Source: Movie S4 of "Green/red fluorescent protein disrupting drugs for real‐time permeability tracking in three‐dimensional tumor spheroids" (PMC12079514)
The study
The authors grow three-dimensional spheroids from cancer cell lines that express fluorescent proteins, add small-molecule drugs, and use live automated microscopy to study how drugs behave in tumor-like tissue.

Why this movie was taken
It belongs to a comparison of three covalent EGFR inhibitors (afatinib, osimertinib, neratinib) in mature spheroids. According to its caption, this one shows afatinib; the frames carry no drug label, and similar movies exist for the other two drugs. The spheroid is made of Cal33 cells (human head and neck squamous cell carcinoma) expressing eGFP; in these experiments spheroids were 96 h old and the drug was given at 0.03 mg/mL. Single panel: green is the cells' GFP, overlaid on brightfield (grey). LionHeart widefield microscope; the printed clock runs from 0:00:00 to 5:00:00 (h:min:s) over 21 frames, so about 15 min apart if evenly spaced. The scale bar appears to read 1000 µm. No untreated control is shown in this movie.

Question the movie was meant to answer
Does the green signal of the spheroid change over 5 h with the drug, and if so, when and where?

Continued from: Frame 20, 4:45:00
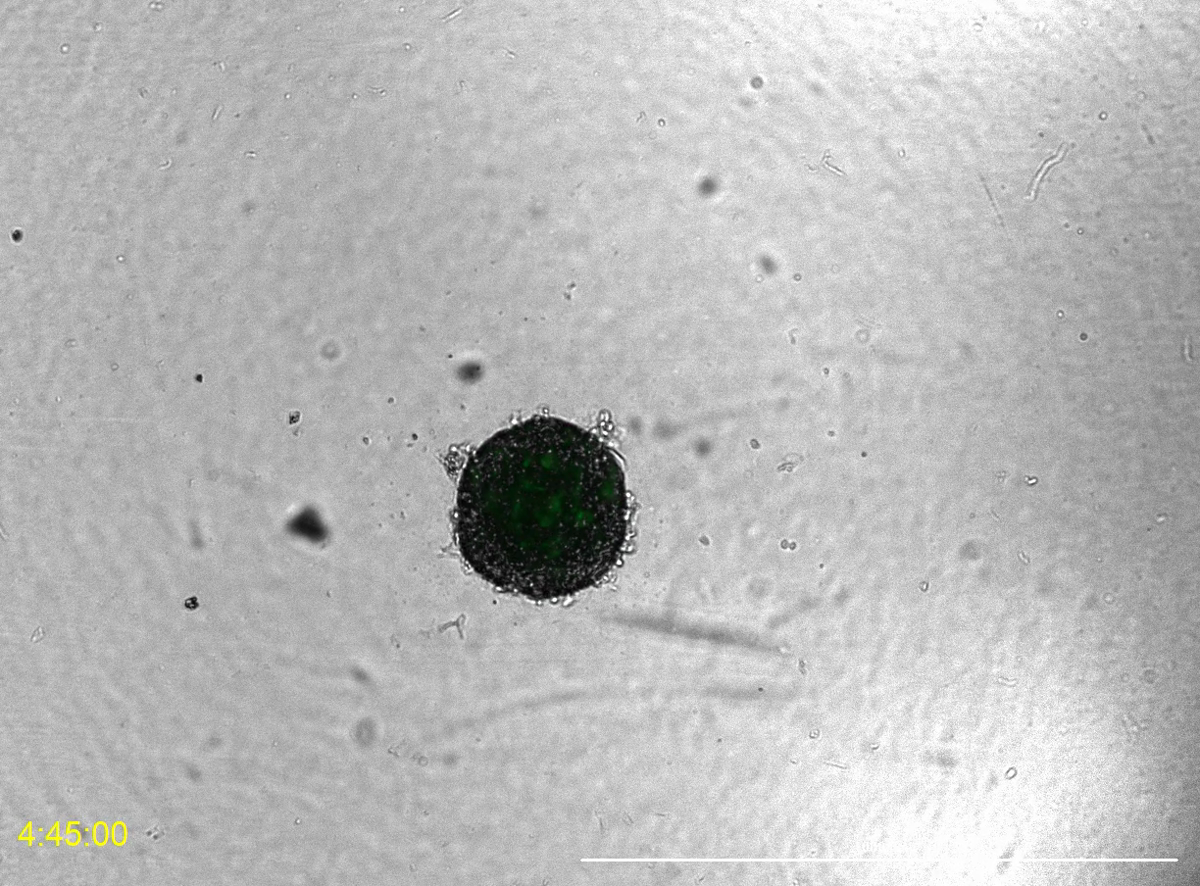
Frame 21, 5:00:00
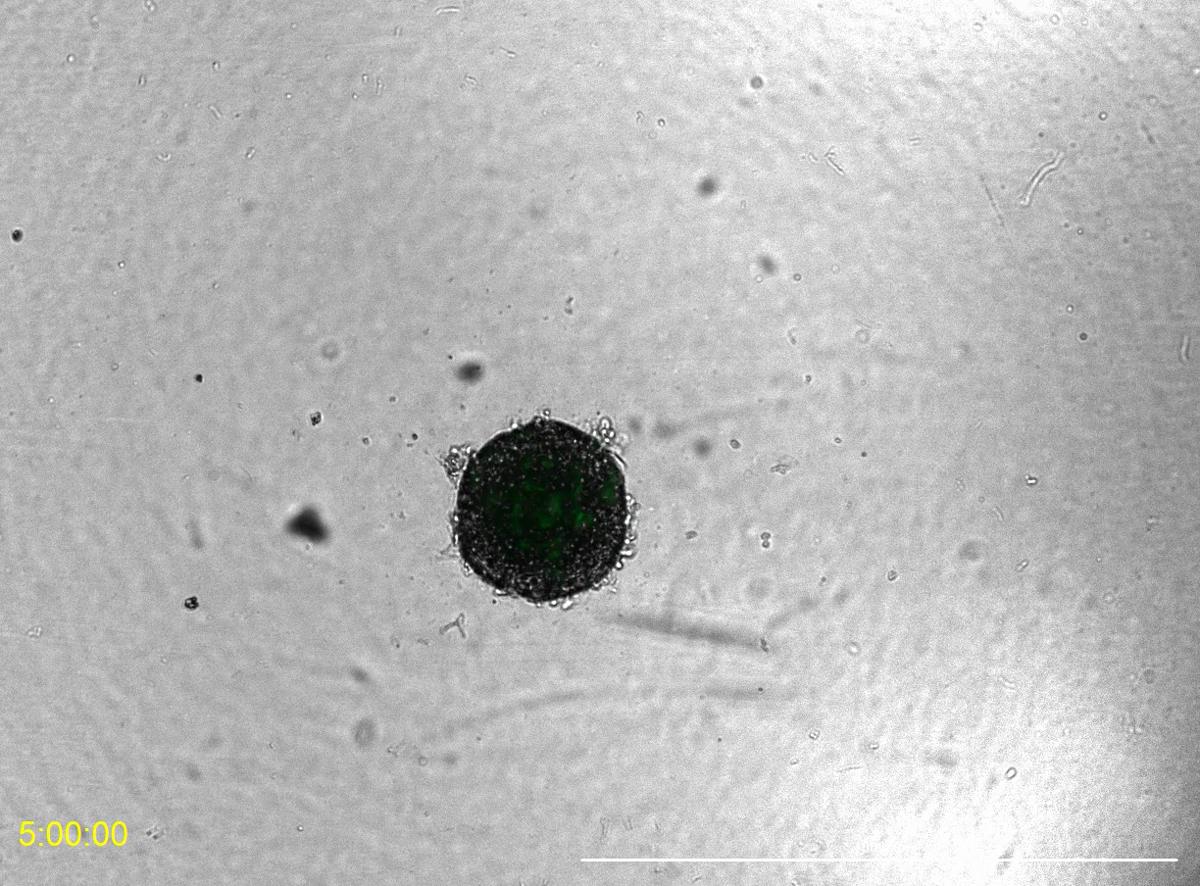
GFP loss has slowed to a trickle by the five-hour mark, with about a tenth of the 0:15 signal left. The diffuse signal falls a little again, and a small group deep inside that stood out at 4:45 loses up to a third of its brightness. The brightest central cell and the holdouts near the rim hardly change in the GFP-only recording (Movie S3), even though the overlay makes them look fainter. Having kept the same brightness for about an hour, these cells may truly tolerate the drug, or they may be dead cells with GFP trapped inside. Gradual fading in the others could mean slow leakage, or blurred light from several cells failing in turn.

The spheroid keeps its size and attached rim bodies, so GFP loss still precedes any breakup. Over the whole movie, GFP changed little between 0:15 and about 1:45, then fell at nearly the same rate from rim to centre, with strong cell-to-cell variation. That delay suits drug build-up to a toxic threshold after it has spread through the tissue, but without an untreated control or a membrane dye, neither drug causation nor cell death is proven here.

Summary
Cal33 cells form a compact spheroid about 280 µm across, so a drug in the medium reaches the outer cells first. Cytosolic eGFP stays in cells with sealed membranes, making its loss a likely but indirect sign of injury. At 0:15 the spheroid had swollen to about 304 µm and dimmed, but its total GFP was about unchanged. It returned to about 289 µm by 1:00, and most cells kept their GFP until about 1:45, when the signal turned slightly patchy. From 1:45 to 2:30 GFP fell by about 30%, the spheroid swelled again, and rounded bodies lined the rim. By 3:15 about 29% of the 0:15 signal was left, by 4:00 about 16%, and by 5:00 about 10%, mostly in scattered cells at many depths. The spheroid reached about 304 µm without breaking up. Leakage through damaged membranes is the likeliest cause; a faint GFP haze around the spheroid from 2:15 to 3:15 in the GFP-only recording (Movie S3) supports it. At roughly 60 µM, afatinib probably also acts beyond EGFR, whose inhibition alone would not remove a protein with a half-life near 26 h [PMC6359690] this quickly.

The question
Yes, GFP falls by about 90% within 5 h. The early dimming (0:00 to 0:15) mainly reflects swelling; the signal then slips only about 12% by 1:45. The main loss runs from 1:45 to 4:00, passes half at about 2:45, is fastest from 2:15 to 3:00, and slows to 5:00. It has no clear starting place. The overlay seems to darken from the rim inward, but brightfield grain hides faint GFP there. In the GFP-only recording the outer cells lead only slightly at 2:30, and rim and centre then keep the same share of their signal. Depth does not predict which cells last. Widefield sums all depths, so a weak gradient could be missed. Still, the neratinib recordings (Movies S1 and S2) show a clear inward front with the same microscope: at 1:45 the rim there keeps about 20% of its 0:30 signal and the centre almost 90%. The movie cannot show that afatinib caused the loss, since there is no untreated control, nor that dark cells are dead. One spheroid per drug allows only a tentative comparison.

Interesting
Cells lose GFP at different times at every depth: some within 10 to 30 µm of the rim hold steady from about 4:00 to 5:00. Cells may differ in drug uptake, lysosomal trapping or membrane repair, or simply in starting GFP. Confidence in the variation is high, in its cause low. Light-sheet tracking with a membrane-impermeant dye, normalised to each cell's initial GFP, would separate these.

The spheroid swells twice. The first swelling is over by 1:00, and its onset at 0:15 is shared by the neratinib and osimertinib spheroids, so medium addition or handling is likely. The second begins around 2:00, as GFP starts to fall quickly, and persists, which would fit failing volume control before or during membrane rupture. I am fairly sure of the size changes but unsure of their causes. Vehicle-only controls, osmolarity matching and ion-channel inhibitors would test them.

The aggregate holds together while its cells lose GFP. Junctions or matrix may outlast membrane integrity, so an intact outline is a poor guide to early toxicity. Confidence is high that it stays intact over 5 h, moderate about adhesion. E-cadherin and matrix imaging, gentle shear and longer recording would help.

